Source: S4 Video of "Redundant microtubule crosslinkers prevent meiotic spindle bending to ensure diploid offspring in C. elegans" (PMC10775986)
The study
The authors film female meiosis inside living, anaesthetised adult C. elegans and remove microtubule-binding proteins singly or together, to test what each does in spindle elongation and spindle integrity during anaphase B (the phase when the spindle lengthens).

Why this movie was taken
It is the triple-depletion case. The worm carries bmk-1(ok391), a deletion in a kinesin-5 motor, and spd-1(oj5), a temperature-sensitive allele of the PRC1 crosslinker, and was fed nmy-2(RNAi) against non-muscle myosin; the caption gives 25°C. GFP::Tubulin (green) marks microtubules and mCherry::H2B (red) marks chromosomes. Single panel, single focal plane, spinning disk confocal, in utero; focus was adjusted by hand during filming. The methods give 5 s between image pairs; no clock or scale bar is visible in the supplied frames. Pixel size is 65 or 46 nm depending on the camera, not stated for this file. Whether this is meiosis I or II is not stated.

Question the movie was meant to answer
Without both crosslinkers and myosin, how do the chromosomes separate, and what happens to the shape and continuity of the spindle?

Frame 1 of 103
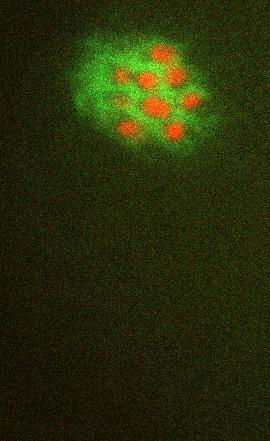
The oocyte divides its chromosomes on a small spindle built without centrosomes. From other work, this spindle normally shortens and turns end-on to the cortex. Homologs (meiosis I) or sisters (meiosis II) then part, and antiparallel microtubules between the two sets slide and grow, driving them apart in anaphase B so that one set can enter a polar body. Kinesin-5 BMK-1 and PRC1-family SPD-1 can both bridge antiparallel microtubules, while the myosin NMY-2 powers cortical contraction. Impairing all three asks whether chromosomes can still separate, and whether the microtubules between them stay together as one structure.

At this point the microtubules form a single broad, continuous mass, with GFP::Tubulin filling the spaces between chromosomes and extending well beyond them on one side. No chromosome-free midzone has opened. H2B marks about nine compact bodies, one faint and probably out of focus, and one large enough to be two overlapping. The worm has six chromosome pairs, but the two lobes of an unseparated pair can each look like a body, so the count alone does not show that partners have parted. With no two facing rows, metaphase is the likelier stage. The cortex is unlabelled, so spindle orientation relative to it is hard to judge.

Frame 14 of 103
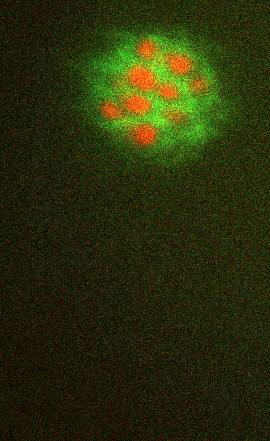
The spindle holds together without visibly separating its chromosomes. Over 13 frames, about a minute if each is one 5 s image pair, GFP::Tubulin remains one broad mass with no lasting gap. The H2B bodies stay embedded in it, and no chromosome-free midzone opens between two sets. Their arrangement changed most abruptly early on, when several bodies vanished and others appeared within a few frames; a focus change or spindle rotation explains that better than chromosome transport. Afterwards the pattern is mostly stable, with only modest shifts.

In one early view, microtubule bundles ran roughly parallel to neighbouring bodies that touched end to end. That suggests a spindle axis, and the bundles keep nearly the same direction through the interval, so the microtubules keep some order despite the depletions. About nine bodies are again visible, but some could be the two halves of unseparated pairs, as expected in metaphase. Anaphase B has not visibly begun, so crosslinker loss is not yet tested under elongation.

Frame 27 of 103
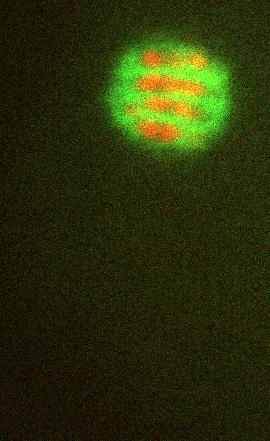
The spindle tightens and its microtubules become clearly ordered, probably as it shortens and prepares for anaphase. GFP::Tubulin goes from a diffuse mass with a ragged edge to a smaller, rounder, brighter body, with parallel bundles running between rows of chromosomes. In other C. elegans oocytes, spindle shortening before anaphase also concentrates microtubules, although hand refocusing or rotation into the plane could add to the brightening here.

The H2B bodies gradually line up into about four rows along the bundles. Rows of two or more separate bodies then give way within about two frames to elongated, partly two-lobed ones. That is probably a different view of chromosomes lying along the spindle axis, since separated partners would not be expected to rejoin. Late metaphase is now the better reading, or the very start of separation, because no shared midzone has opened. Impairing the crosslinkers has not prevented parallel bundling at this stage; chromosome-bound or other bundling factors may suffice, or residual SPD-1 activity may help.

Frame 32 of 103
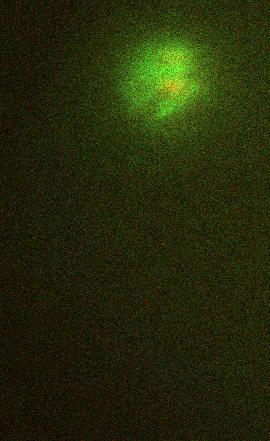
The spindle probably drifts or rolls out of the focal plane rather than coming apart. In about 25 s its outline shrinks, and GFP::Tubulin and H2B dim together, most sharply in the last 5 s step. Microtubule disassembly could remove tubulin signal but would not make chromosomes vanish, so a section grazing the edge of a rounded spindle fits better.

On the way out, the elongated H2B rows give way within one step to separate bodies, with several apparent pairs spaced along the spindle axis. These could be partners beginning to part. However, the bundle direction also tilts as bodies drop out, so the plane may be cutting different chromosomes, and separation cannot be measured here. Tubulin still fills the spaces between them and parallel bundles persist until the fade, suggesting that the order seen earlier is not confined to one plane. Anaphase onset remains unresolved, and this dim view says nothing about spindle integrity.

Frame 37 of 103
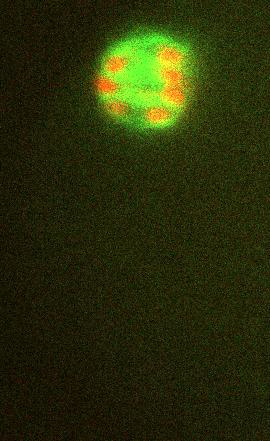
The chromosomes have now clearly parted: anaphase is under way, with a microtubule-filled midzone between two sets. As the spindle returns to focus, brightening in both markers confirms that the earlier fade was not disassembly. The H2B bodies form two facing groups, and by the end three on one side face four on the other, so at least one partner is probably out of plane. The spaced pairs seen before the fade were therefore probably partners already parting.

The whole spindle is also turning: over about 20 s its bundles and the line joining the two sets swing together by about 30°, while the sets keep facing each other. In control C. elegans oocytes the shortened spindle likewise turns until it is perpendicular to the cortex (PMC7571700), so this is probably the start of that turn.

The sets move apart only slightly, by perhaps 15% over the last 15 s, and refocusing may contribute. The tubulin outline stays rounded without lengthening, while chromosomes come to lie near its edges. That resembles anaphase A, with chromosomes moving outward within the spindle, more than anaphase B elongation. GFP::Tubulin remains strong between the sets, and bands span the midzone, so initial separation has not torn the spindle apart despite the depletions.

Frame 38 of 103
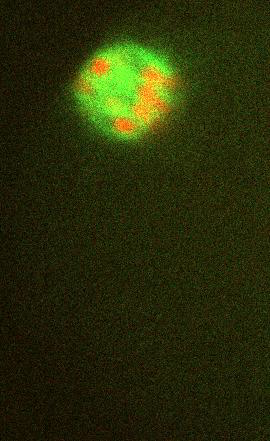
The spindle keeps rotating as a whole, and fast: in a single step, about 5 s, its axis swings by roughly 25° in the same direction as before, while its chromosome sets stay apart and its midzone stays filled with microtubules. Bundles and chromosome sets turn together, so the spindle behaves as one connected body. A slight roll or tilt accompanies the turn. One set loses focus, with one H2B body still sharp and the others faint, and the facing set appears as a crowded, staggered group with extra bodies on its outer side. Such a rapid, lopsided change fits a new section through a three-dimensional set better than chromosomes clustering or travelling.

The spacing between the sets is about the same. The GFP::Tubulin outline stays rounded, so anaphase B elongation is still not evident. Tubulin remains continuous between the sets, although the distinct bands seen before are harder to follow; a changed viewing angle is likelier than sudden loss of bundling. The spindle therefore remains intact despite the depletions, but has not yet visibly been stretched.

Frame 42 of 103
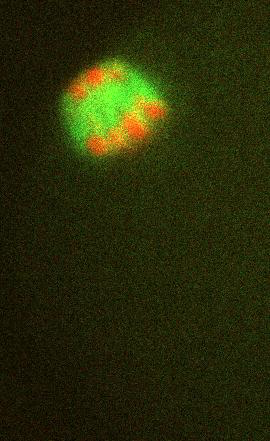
The spindle finishes turning and now stands end-on to the oocyte's edge, its two chromosome sets parted but not moving further apart. Its axis swings roughly another 25° in the first two steps, then settles, for a total of about 80° since it came back into focus. The faint edge of the ooplasm's diffuse tubulin shows the result: one set lies against that edge and the other faces the interior. This is the perpendicular stance that normally readies one set for a polar body, so impairing both crosslinkers and NMY-2 has not prevented it. The motor responsible is not reported here; from other work, dynein is the usual candidate.

As the turn ends, the crowded arrangement resolves in one step into facing rows, three H2B bodies opposite about four. The rows then keep roughly the same spacing for about 15 s, while one body in the smaller row fades, probably by leaving the plane.

The chromosomes lie along the spindle's outer faces, with little GFP::Tubulin beyond them and a dense mass between, so this spindle is probably near the transition from anaphase A to B. The midzone is uneven, with a bright strand along one side, but remains continuous. Without visible lengthening, it is too early to say whether crosslinker loss weakens the midzone under elongation.

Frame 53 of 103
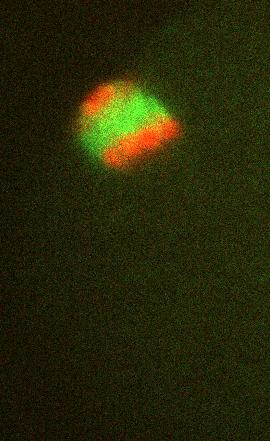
The spindle's two chromosome sets consolidate while their microtubules become concentrated between them, but anaphase B lengthening has still not visibly begun. Over about 55 s, the separate H2B bodies of the larger set blend into a nearly continuous plate, and two bodies opposite merge into a short bar. The plate hardly shortens, so its gaps probably close through closer packing or out-of-plane chromosomes entering focus, not a large contraction of the row.

GFP::Tubulin overlaps the larger set less, leaving a clearer boundary between plate and midzone. That fits polar microtubules being lost as chromosomes reach the poles, as in other C. elegans oocytes late in anaphase A, although a changing section could contribute. The sets stay about equally far apart, or slightly closer, and lie at different angles, perhaps through tilt or uneven separation. The midzone stays continuous but brighter along one flank, so it still links the sets without having visibly pushed them apart.

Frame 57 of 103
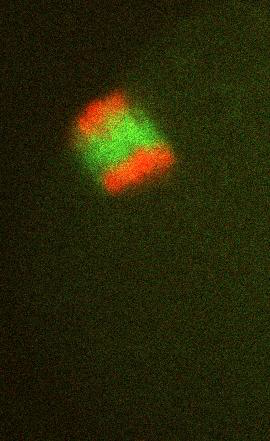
The spindle probably begins to lengthen: its chromosome sets move modestly further apart, by perhaps a tenth to a fifth over about 20 s. The whole spindle shifts, but the larger set travels farther than the smaller one, so their spacing grows. The smaller set also shows more H2B along its length and becomes nearly parallel to the plate, so its earlier tilt was at least partly a sectioning effect, and tilt could still inflate the apparent gain.

Meanwhile the microtubules lose their rounded bulge and form a straighter-sided column between the sets, with GFP::Tubulin dimmer along the flanks. In other C. elegans oocytes, the transition to anaphase B likewise leaves microtubules mainly between the chromosomes, where they push outward. Sliding by other motors or microtubule growth could provide that push here, since BMK-1 and SPD-1 are impaired; this movie cannot distinguish them. The midzone remains continuous, with no visible tear or bend, but the stretch is still small.

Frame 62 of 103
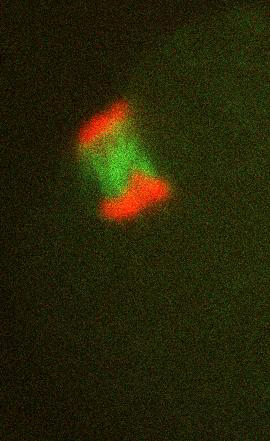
Anaphase B is now more convincing: the spindle stretches its chromosome sets apart by roughly another fifth in about 25 s. The gain builds over several steps while both H2B sets stay bright and the smaller one sharpens, making tilt or refocusing alone a weaker explanation than before. An outward push therefore persists despite impaired BMK-1 and SPD-1, probably from microtubule growth, other sliding motors or residual SPD-1 activity. In otherwise normal C. elegans oocytes, chromosomes are thought to be pushed apart mainly by central-spindle microtubules assembled through CLS-2 (PMC5684144), which is not targeted here.

As the sets part, the midzone narrows and GFP::Tubulin dims, particularly along one flank. Microtubules may be sliding into less overlap or depolymerising. Bleaching is an unlikely cause, because the ooplasm's diffuse tubulin signal does not fade.

Tubulin still links the sets, so the spindle has not broken. The larger plate loses its straight edge as part of its chromatin comes to protrude into the midzone, with microtubules on both sides. A chromosome may be lagging under uneven force, although one entering the focal plane could look similar. The smaller set remains a straight bar.

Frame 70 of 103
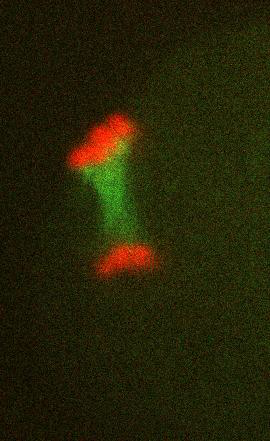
The spindle now elongates strongly despite impaired BMK-1 and SPD-1: over about 40 s at the nominal interval, its chromosome sets move roughly half as far apart again. The spacing grows in nearly every step, so this is sustained anaphase B rather than one refocusing jump. Some other activity must push or pull the sets apart, perhaps another sliding motor, microtubule growth or residual SPD-1.

The midzone stretches into a narrow, slightly waisted column. GFP::Tubulin recedes from its flanks and dims, especially toward the lagging-chromosome set, consistent with microtubules sliding past one another while peripheral ones are lost, though focus also contributes. The column remains continuous, without a clear break.

The protruding chromatin travels outward with its set and never stretches into a bridge, weakening my lagging-chromosome suggestion. It disappears as that set dims and shrinks, probably leaving the plane, while the opposite set broadens and becomes lobed. The sets' apparent size difference has therefore reversed and reflects sectioning, not unequal chromosome numbers.

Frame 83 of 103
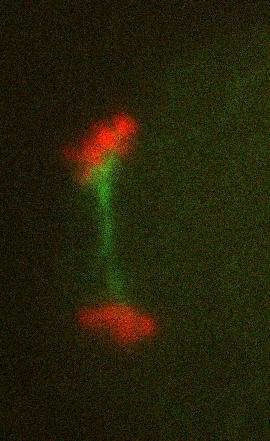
Anaphase B continues, but the spindle now pays for length with width. Over about 65 s the chromosome sets move roughly half as far apart again, quickly at first and at about half that speed by the end. Nearly all the travel belongs to the inner set, while the other stays almost in place at the edge of the ooplasm, perhaps because it is anchored or blocked there; the unlabelled cortex leaves that open.

The midzone collapses from a broad column into a single thin strand, dimming most toward the travelling set. Microtubules have probably slid into less overlap while outer ones disassembled; focus may add to the dimming, but the steady ooplasm signal argues against bleaching. Late in the interval the strand bows slightly, then looks offset and weakest near the travelling set, as that set begins to shift sideways. The bow suggests a flexible bundle bent by compression or by sideways drag at its end rather than a purely stretched tether. Faint GFP::Tubulin still bridges that spot, so a break is not established.

Both H2B sets become more lobed, probably through tilt or loosening.

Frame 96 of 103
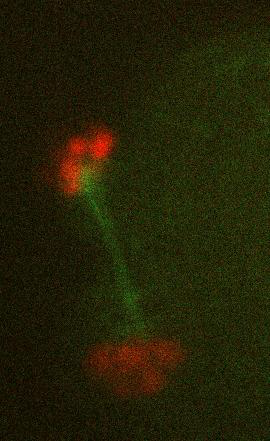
Anaphase B continues more slowly and in fits, and the spindle stays connected: the chromosome sets move perhaps a sixth further apart over about 65 s, with a stall of about 10 s midway and no clear gain in the last step. The spindle also pivots by about 10° as the sets shift sideways in opposite directions. The inner set still covers most of the lengthwise distance. The other now sits at or just beyond the ooplasm's edge, with the diffuse tubulin stopping beside it. It may occupy a shallow bulge, but without a membrane marker a polar body cannot be claimed.

The midzone strand bows modestly during the fastest sideways shift, then straightens and again reaches the travelling set, while separation goes on. The weak, offset spot I noted was therefore probably a focus effect or a reversible bend, not a developing break; sideways drag on a flexible bundle explains the bow at least as well as compression. A later fade at mid-strand also reverses. The strand ends thin, dim and gently curved, consistent with continued microtubule loss. Some residual or alternative bundling must hold it together despite the depletions.

H2B bodies in the less mobile set become more distinct and cup the strand's end, while the opposite set dims and spreads, partly from defocus.

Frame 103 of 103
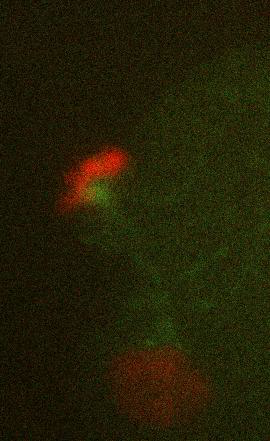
Anaphase B has essentially stopped, and the microtubules linking the chromosome sets are losing their last clear order. Over about 35 s the spacing shows no lasting gain; in the last 15 s both sets and the ooplasm's edge shift together, so that movement is probably of the whole oocyte.

The midzone strand first loosens into a broader, fainter band beside the less mobile set, then dims along its length. A thin line briefly spans the apparent gap next to that set, and only traces remain at the end, so disassembly is likelier than one abrupt snap. The adjoining H2B stays bright, arguing against wholesale focus loss, but the strand could still slope out of plane. A GFP::Tubulin tuft persists against the less mobile set, where microtubules are probably more stable.

Meanwhile faint microtubule filaments appear outside the spindle, some branching into the ooplasm from the strand near the inner set. Tubulin may be starting to assemble in the cytoplasm as the meiotic spindle is dismantled, though their fate lies beyond the movie.

The less mobile set flattens from a cup into a bar, probably by turning. The other rounds into a smooth mass, through defocus, tilt or perhaps decondensation.

Thus chromosomes separated widely despite all three perturbations, on a spindle that thinned and bent; the final dimming leaves breakage unresolved.

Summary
The acentrosomal oocyte spindle holds chromosomes within aligned microtubules, parts them, turns end-on to the oocyte's edge, then drives the two sets outward from the microtubules left between them. Times assume 5 s per frame. Until about 2.5 min (frame 32), GFP::Tubulin formed one mass around the H2B bodies and tightened into parallel bundles, probably in late metaphase. From about 2.7 to 3.3 min (frames 33–40) the spindle swung about 80° and came to stand perpendicular to the ooplasm's edge; during this turn two facing sets became clear (by frame 37). They then stayed about equally far apart until about 4.3 min (frame 53), at the faces of a dense midzone, probably late anaphase A.

Anaphase B lengthening began at roughly 4.5 min (frames 53–57). Spacing about doubled by 5.8 min (frame 70) and reached about 3.7 times its frame 53 value by 8 min (frame 96), mostly through travel of the inner set, with little gain afterwards. The midzone narrowed to a column, then a thin strand that bowed, straightened and finally faded to traces while faint filaments appeared in the ooplasm. Sliding, microtubule growth and peripheral disassembly could together explain this; the frames do not separate them. Bleaching is unlikely, since the ooplasm's tubulin signal stays steady.

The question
The movie answers partly. Chromosomes separate widely despite all three perturbations: two sets part by frame 37, then anaphase B carries them apart from about frame 57 to 96. An outward-driving activity therefore remains. Central-spindle microtubules built through CLS-2 are a candidate from other work (PMC5684144), although residual SPD-1 activity or incomplete NMY-2 depletion cannot be excluded.

The spindle changes from a rounded body (frame 53) to a waisted column (frame 70), then a thin, bendable strand (frames 83–96). It stays continuous through most of elongation. Late continuity is unresolved: only faint traces link the sets at frame 103, and a single plane cannot distinguish disassembly, breakage and defocus.

The paper's control movie warns against reading thinning, bending or late fading as defects: its midzone also narrows, bends and loses its bridge. What differs is the extent. The control sets reach about 2.5 times their starting spacing and then come back together, whereas these reach about 3.7 times and do not return while filmed. In the bmk-1; spd-1(RNAi) movie without myosin depletion, the strand bends sharply and the sets swing together, so contraction may normally fold the spindle. These are single oocytes, so the comparison is only suggestive.

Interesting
1. The inner set does nearly all the late travelling, while the other sits at, then slightly beyond, the ooplasm's edge. The cortex may anchor or block it, so a symmetric push moves only the inner set. The asymmetry is clear; anchoring is a guess, and so is a polar-body-like bulge. A membrane marker, volume imaging and spindles detached from the cortex would test it.

2. The strand bows around frames 83–87, as the inner set slips sideways, and straightens by frame 88 while separation continues. Sideways drag on a flexible bundle is the simplest reading; compression from an outward push is possible. My confidence is low to moderate. In otherwise normal oocytes, cutting the central spindle at the anaphase A to B transition stops separation (PMC5684144). The same cut here, early and late, would show whether this thin strand still pushes.

3. At the end, the inner set's H2B is broad, smooth and dim, while the other remains a bright bar. This could be early decondensation, which would favour meiosis II, or simply defocus and tilt. My confidence is low. Z-stacks with a nuclear-envelope marker and longer filming would decide.

